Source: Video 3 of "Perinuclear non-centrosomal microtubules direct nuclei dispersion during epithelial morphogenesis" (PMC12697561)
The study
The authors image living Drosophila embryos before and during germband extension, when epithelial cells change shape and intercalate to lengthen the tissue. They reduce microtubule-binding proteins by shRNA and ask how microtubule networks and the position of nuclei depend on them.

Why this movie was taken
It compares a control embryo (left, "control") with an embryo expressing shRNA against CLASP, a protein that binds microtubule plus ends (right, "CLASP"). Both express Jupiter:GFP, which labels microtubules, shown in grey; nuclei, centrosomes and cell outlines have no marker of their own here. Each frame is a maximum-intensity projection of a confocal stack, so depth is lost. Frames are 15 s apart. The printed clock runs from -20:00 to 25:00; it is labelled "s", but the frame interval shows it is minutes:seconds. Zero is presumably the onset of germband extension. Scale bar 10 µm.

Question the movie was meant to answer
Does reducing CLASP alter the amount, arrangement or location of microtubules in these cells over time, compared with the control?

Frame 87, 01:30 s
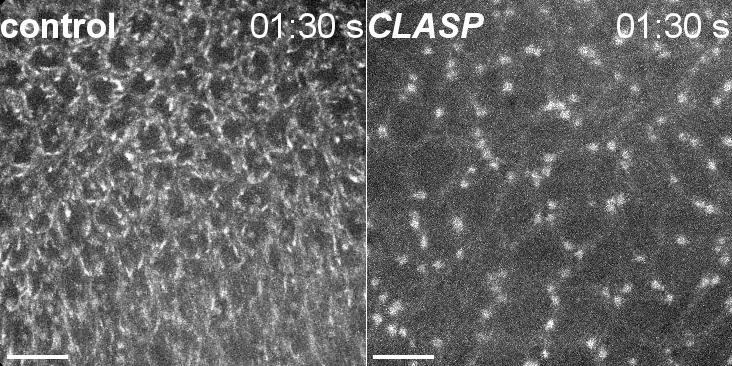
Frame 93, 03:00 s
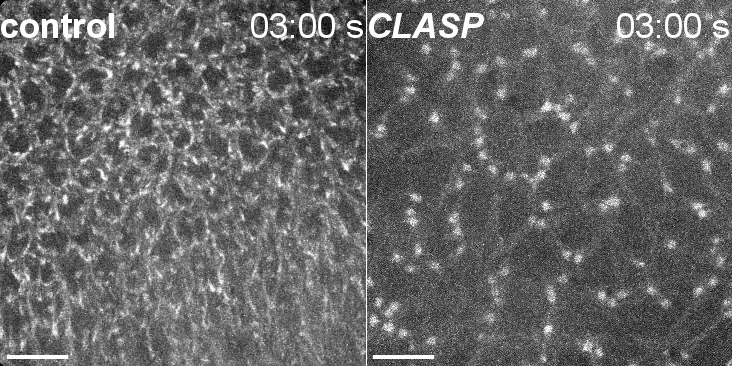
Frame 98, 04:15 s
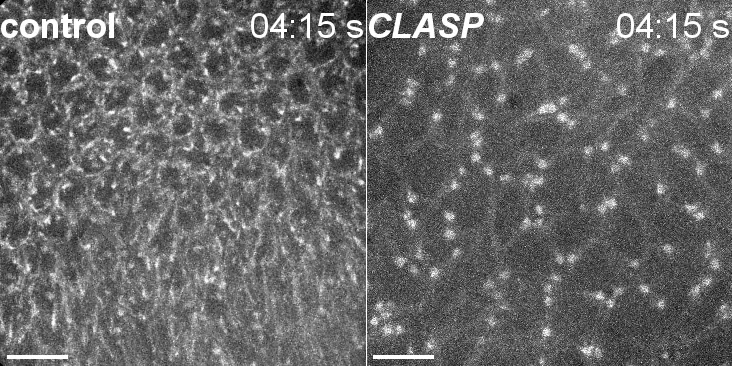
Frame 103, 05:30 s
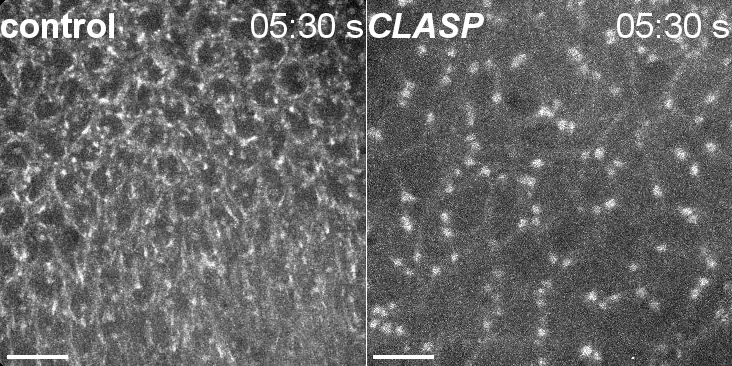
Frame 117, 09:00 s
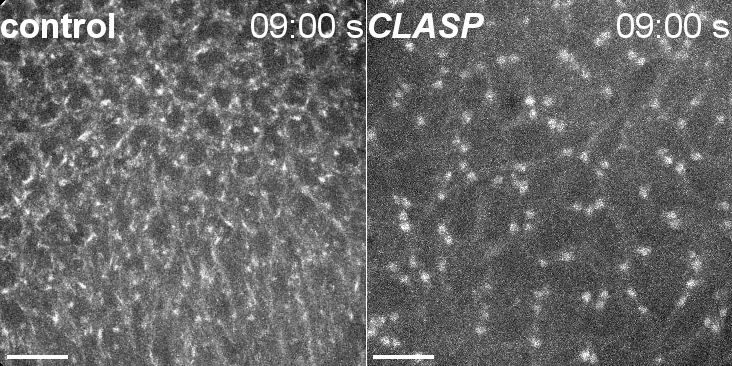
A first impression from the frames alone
The CLASP-depleted tissue lacks every phase of tissue movement seen in the control, not only extension. Seen: from 00:00 to 05:30 the control sheet moves away from its edge rows. It reverses near 07:00, then flows at 3–4 µm per minute and lengthens by up to 5% per minute. Depleted puncta only drift at about half a micrometre per minute, without reversal, and strain stays below 1% per minute. Established: mesoderm invagination pulls on the ectoderm just before germband extension. Inference: because the early movement, probably imposed from outside the field, is missing as well as local extension, the cause may be embryo-wide (failed invagination, failed cellularisation or developmental arrest) and not only failed intercalation. A different imaged region, orientation or time alignment could also explain it.

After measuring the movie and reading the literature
One CLASP-depleted fly embryo does not extend
In the single CLASP-depleted fly embryo filmed, the tissue does not lengthen and lacks the control's large shift and reversal, but it already looks sparse in nuclei and centrosomes 20 minutes earlier, so the cause of the stillness is untested.

Limits first. There is one CLASP-depleted embryo, one control (reused in Video 2 and apparently Video 1) and one Patronin-depleted embryo. Ventral furrow, membranes and ploidy cannot be seen, and the passages read give no rule for time zero or the region filmed. Cause is untested.

What is seen. From 10 to 25 min the control extends along x in 7 of 7 two-minute blocks, at up to 6.4% per minute. The Patronin embryo extends in 7 of 7, at up to 3.7%. The CLASP embryo extends in 0 of 7; it contracts slightly. Tracking of its puncta agrees, and late control-like motion injected into its frames is recovered. Absence of extension is secure for this embryo.

The early phase is less secure. The control shifts at 1.3 um/min, reverses near 7 min and then flows at 3-4 um/min, while CLASP drifts at about 0.4 um/min with only a tiny change of vertical direction. That difference is translation, which rolling or stage drift could also give. As strain, the early phase is the same within error in all three embryos. The title's 'every phase' is therefore too strong.

The Patronin embryo also keeps bright centrosomes and few other microtubules, yet shifts, reverses and extends weakly. Losing this network need not stop the tissue.

The CLASP field also looks sparse before extension: about 100 puncta against 195 in Patronin at -20 min. Nuclear ghosts are about half as dense at filter scales 7-9, but the ratio vanishes at scales 5 and 11, so the exact halving I first measured is not robust. Fig. 3F shows fewer, larger CLASP nuclei at 0 min, and depletion is maternal. A published study finds such low densities in some embryos with syncytial division defects.

My reading, at about 0.5, is an early defect followed by failed or very late gastrulation. Delay or clock error, and another region, remain real rivals. Failed cellularisation is disfavoured because other CLASP images show cell outlines. Failed mesoderm invagination alone does not fit, since twist embryos still begin to move posteriorly.

The paper reports nuclear dispersion, not tissue flow or density, in CLASP embryos. If more embryos behave like this one, part of the dispersion defect could follow from absent tissue movement. Whole-embryo imaging of several embryos, and depletion after cellularisation, would decide.

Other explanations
1) Clock misalignment or simple delay (about 0.22). FOR: no rule for time zero found; the clip would have to end before the control's 0 min, an error of at least 25 min, and a long cycle-14 interphase could hold 45 min. AGAINST: authors label it GBE; no mitosis seen in 45 min, so an ordinary earlier cycle is unlikely (inference).
2) Different region or orientation (about 0.15). FOR: no landmarks. AGAINST: most trunk ectoderm deforms during 25 min of GBE (established knowledge); sparse puncta are not explained.
3) Failed intercalation only (about 0.08). FOR: only extension is shown absent as strain; early strain equals the other embryos'. AGAINST: the shift and reversal are also missing; Patronin embryos, with worse dispersion (91% against 74% of nuclei apical), still extend.
4) Drift correction or mounting (about 0.05). Could remove translation, not strain.
5) Tracking artefact: rejected for the late phase.
6) The control's early shift is rolling, not mesoderm pull: open, since early strain does not separate the embryos. AGAINST: Patronin shows the same order of movements, and germband cells do move ventrally early in GBE.

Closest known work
Nearest opened: PMC11450824 (de Leeuw 2024, passages): colchicine embryos with undispersed nuclei have disrupted intercalation. Same: microtubule disruption with an extension defect. Differs: acute drug, no CLASP, T1 events still occur.
PMC11081494 (Lye 2024, passages): twist embryos move only slightly ventrally but begin to move posteriorly. Differs: early movement is reduced but extension persists.
PMC5374399 (passages): nuclear density after the last syncytial mitosis 26.5+/-1.8 per 1000 um2 in controls, down to 12.2 in some maternal-haploid embryos, with surface nuclei eliminated. Same: sparse blastoderm after division defects. Differs: other gene, no flow measured.
PMC12697561 (source, opened): CLASP nuclei fail to disperse; no tissue motion.
PMC13197460 (abstract only): heat causes mitotic failure, loss of cortical nuclei and gastrulation defects.
Left as new: only the description that one CLASP-depleted embryo shows no extension and looks sparse beforehand.

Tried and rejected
Rejected: blindness of tracking in the late phase; duplicated frames; a necessary effect of losing non-centrosomal microtubules (Patronin embryo). Withdrawn after recheck: my single-scale nuclear densities (13 against 25-27), because the ratio depends on filter scale and the control count has no plateau; and the statement that every early component is missing, because early strain does not separate the three embryos. Orphan centrosomes are not needed to explain the puncta but are not excluded. Searches on CLASP/Orbit in early embryos found no open paper directly on point.

